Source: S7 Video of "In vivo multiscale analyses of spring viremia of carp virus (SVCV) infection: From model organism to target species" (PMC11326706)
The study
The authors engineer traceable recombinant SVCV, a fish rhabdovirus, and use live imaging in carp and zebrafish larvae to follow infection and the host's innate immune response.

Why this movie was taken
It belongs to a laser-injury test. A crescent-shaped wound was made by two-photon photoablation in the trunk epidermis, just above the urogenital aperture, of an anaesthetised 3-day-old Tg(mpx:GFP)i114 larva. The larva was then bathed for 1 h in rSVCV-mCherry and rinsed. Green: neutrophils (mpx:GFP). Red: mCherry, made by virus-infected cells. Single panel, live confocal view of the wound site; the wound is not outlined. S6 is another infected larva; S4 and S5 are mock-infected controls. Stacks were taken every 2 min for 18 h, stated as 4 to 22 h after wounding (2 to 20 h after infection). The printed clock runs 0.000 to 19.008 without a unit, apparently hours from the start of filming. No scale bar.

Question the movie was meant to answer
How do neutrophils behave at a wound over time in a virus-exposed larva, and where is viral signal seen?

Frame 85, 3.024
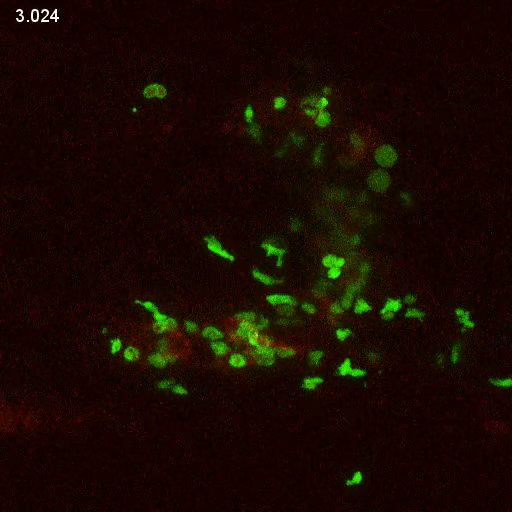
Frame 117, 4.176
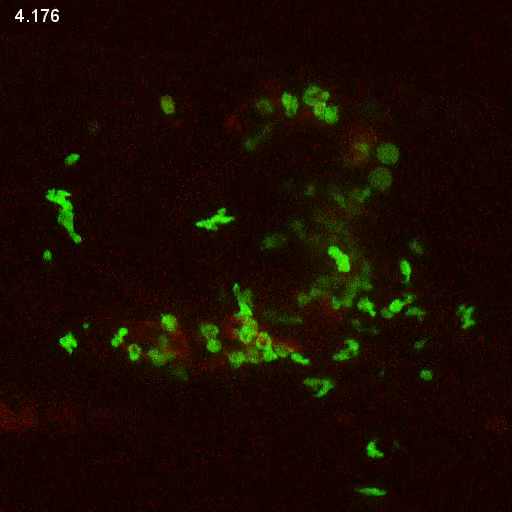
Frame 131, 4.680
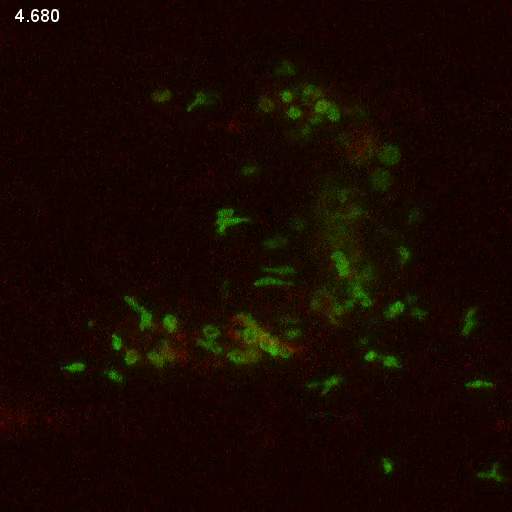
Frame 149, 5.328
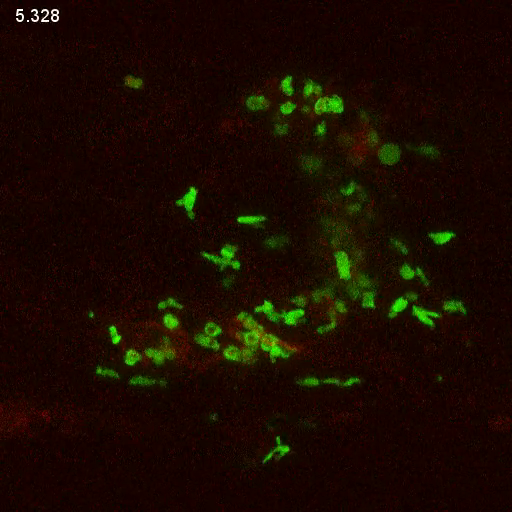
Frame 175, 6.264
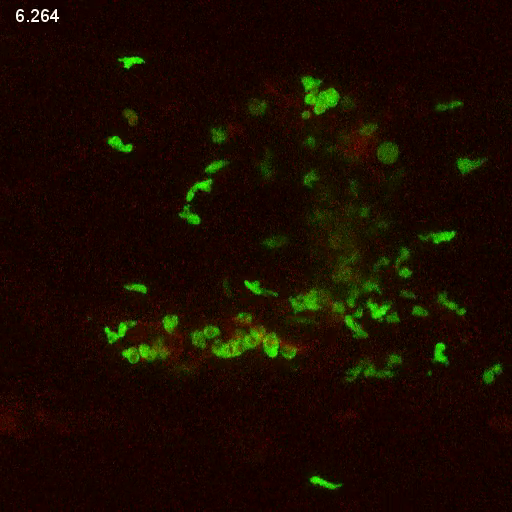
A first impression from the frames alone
A GFP-positive body keeps its red signal as GFP disappears, then travels away from the wound. Seen: a bright mpx:GFP pair compacts, dims and hollows around frame 85. It is mixed by about frame 117, nearly red-only by about 300, and then leaves dorsally and outward over hours. Crawling neutrophils touch it without removing it. Known: EGFP is quenched by acid, whereas mCherry and lipofuscin-like autofluorescence resist it. Inference: this may be a dying neutrophil acidified inside an unlabelled macrophage, whose cargo survives as a red, mobile remnant. If the red is viral mCherry, an infected or virus-laden cell is being carried out of the wound, a possible dispersal route. The directed late exit is hard to explain for inert debris.

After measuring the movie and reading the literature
Fading green cell leaves a wandering red remnant
One bright green immune-cell body beside a laser wound in a virus-exposed fish lost its green glow over about eight hours, kept a steady faint red glow and then travelled out of view; similar red material in uninfected fish makes virus an unnecessary explanation, and removal of a dead cell by an unseen scavenger cell the most likely one, though this was not tested.

What cannot be tested comes first. These movies have no macrophage marker, pH probe, death stain or viral stain, and the complete event was followed in one body in one of four movies. Mechanism is therefore inference.

What is seen is clear. At the dorsal edge of a laser wound, a rounded body saturated with neutrophil GFP sits apart from the crowd. Between frames 76 and 81, about eleven minutes, its green halves and the body compacts. The green then fades over about eight hours, faster late than early. Red stays flat at 35 to 38 grey levels above background for frames 82 to 370 and drops later. So after the collapse, steady red is unmasked. Whether red changed during the collapse is unreadable, since bright GFP bleeds into red, and a measurement inside the early body did not support definite red cores.

The remnant loops for hours. Neutrophils touch it at frames 298 to 334 and leave. It then runs almost straight for about 200 pixels to the field edge. The usable fixed features shift 15 to 24 pixels, partly in the same direction, so drift contributes little.

Is the red viral? Mock larvae show that virus is not needed. Both have red at the wound from the first frame. In mock S5 a round green cell beside red debris turns yellow and dims, and a compact red body moves tens of pixels, lying in or over a dim elongated cell at frames 350 to 370. Mock S4 gains a stationary red body. These are partial matches: the S5 trace slid onto neighbouring debris, its mobile body came back, and neither mock shows the long exit. Virus therefore stays possible, at about 10%.

The best reading, at about 60%, is a dying neutrophil in an unmarked phagocyte that loses GFP and is carried off as a red remnant. In Drosophila, corpses acidify in about 25 minutes and GFP is quenched inside motile macrophages. Our fade takes hours, so acid alone fits poorly and slow degradation would be needed. Rupture of a neutrophil with passive movement is the main rival. Red debris is known in injured zebrafish liver. One paper states that neutrophil efferocytosis has not been reported after larval wounding, so a proven case would have modest value.

The source paper quantifies mean wound GFP only; the passages read and Fig 12 and S12 Fig do not show this event. An mpeg1 reporter and pH probe in uninfected wounded larvae would decide it.

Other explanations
1. Viral mCherry in an infected or virus-laden cell being dispersed: about 10%. For: exposed larva; the full sequence with long exit was seen only here, 0 of 2 mocks; red across the collapse is unreadable. Against: red flat for frames 82-370 rather than rising; red remnants, including a mobile one, exist in mock; a red signal this early, about 2 h after exposure, is unlikely to be made by virus (inference). Frequencies in mock and infected were not compared.
2. Neutrophil that ate red debris, then ruptured or lost GFP, moved passively or by other cells: about 15%. For: GFP-poor reddish inclusions before the collapse, fast GFP loss, neutrophil contacts just before the straight run. Against: the exit continues for about 200 px after contacts end.
3. A living cell, including a neutrophil or weakly mpx-positive macrophage, that loses GFP and stays motile itself: about 10%. For: active-looking motion. Against: compaction, and start at saturated GFP.
4. Focus, bleaching, bleed or drift alone: about 2%. Against: flat red, stable neighbour, small landmark shift.
About 3% is left for causes not considered.

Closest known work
PMC7612538 (opened), the nearest: Drosophila CharON. Same: corpse taken up (5-7 min), acidified (about 25 min), GFP quenched while red remains, macrophages stay motile. Differs: engineered pH reporter whose red rises, labelled macrophages, embryo development.
PMC6328554 (opened): injured zebrafish liver. Same: red-shifted autofluorescent granules, and red inclusions perhaps from neutrophil debris. Differs: no neutrophil death seen, no travel.
PMC5105078 (passages opened): neutrophil apoptosis in zebrafish tail wounds under CDK9 inhibition. Differs: no such single-body history in the passages read.
PMC8601713 (opened): states that neutrophil apoptosis with macrophage efferocytosis has not been reported after wounding in larval zebrafish, favouring reverse migration. That is one paper's statement.
PMC6028026 (opened): zebrafish wound macrophages hold GFP vessel debris, not neutrophils.
PMC6746390 (abstract only): cargo shuttling from neutrophils to macrophages; a lead only.
LEFT AS NEW: one time-resolved history of a wound-side mpx:GFP body losing GFP in two phases while a steady red remnant moves away.

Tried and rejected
Red rising with time: not seen for frames 82-370; untestable across the collapse because of bleed and saturation. Duplicate frames: none. Drift as sole mover: usable landmarks shift only 15-24 px. An automated red-remnant count gave 43, 29, 22 and 55 long tracks in S7, S4, S5, S6, mostly wound, gut and fixed spots with hopping links, so no mock/infected frequency comparison was possible. Red versus GFP inside the body before the collapse gave no consistent red enrichment in GFP-poor zones (for example R 48 v 72 at frame 31, 61 v 59 at frame 46), so 'red cores' in the early body are visual only and this speaks against firm pre-existing red cargo. S5 conversion trace contaminated by neighbouring red debris.

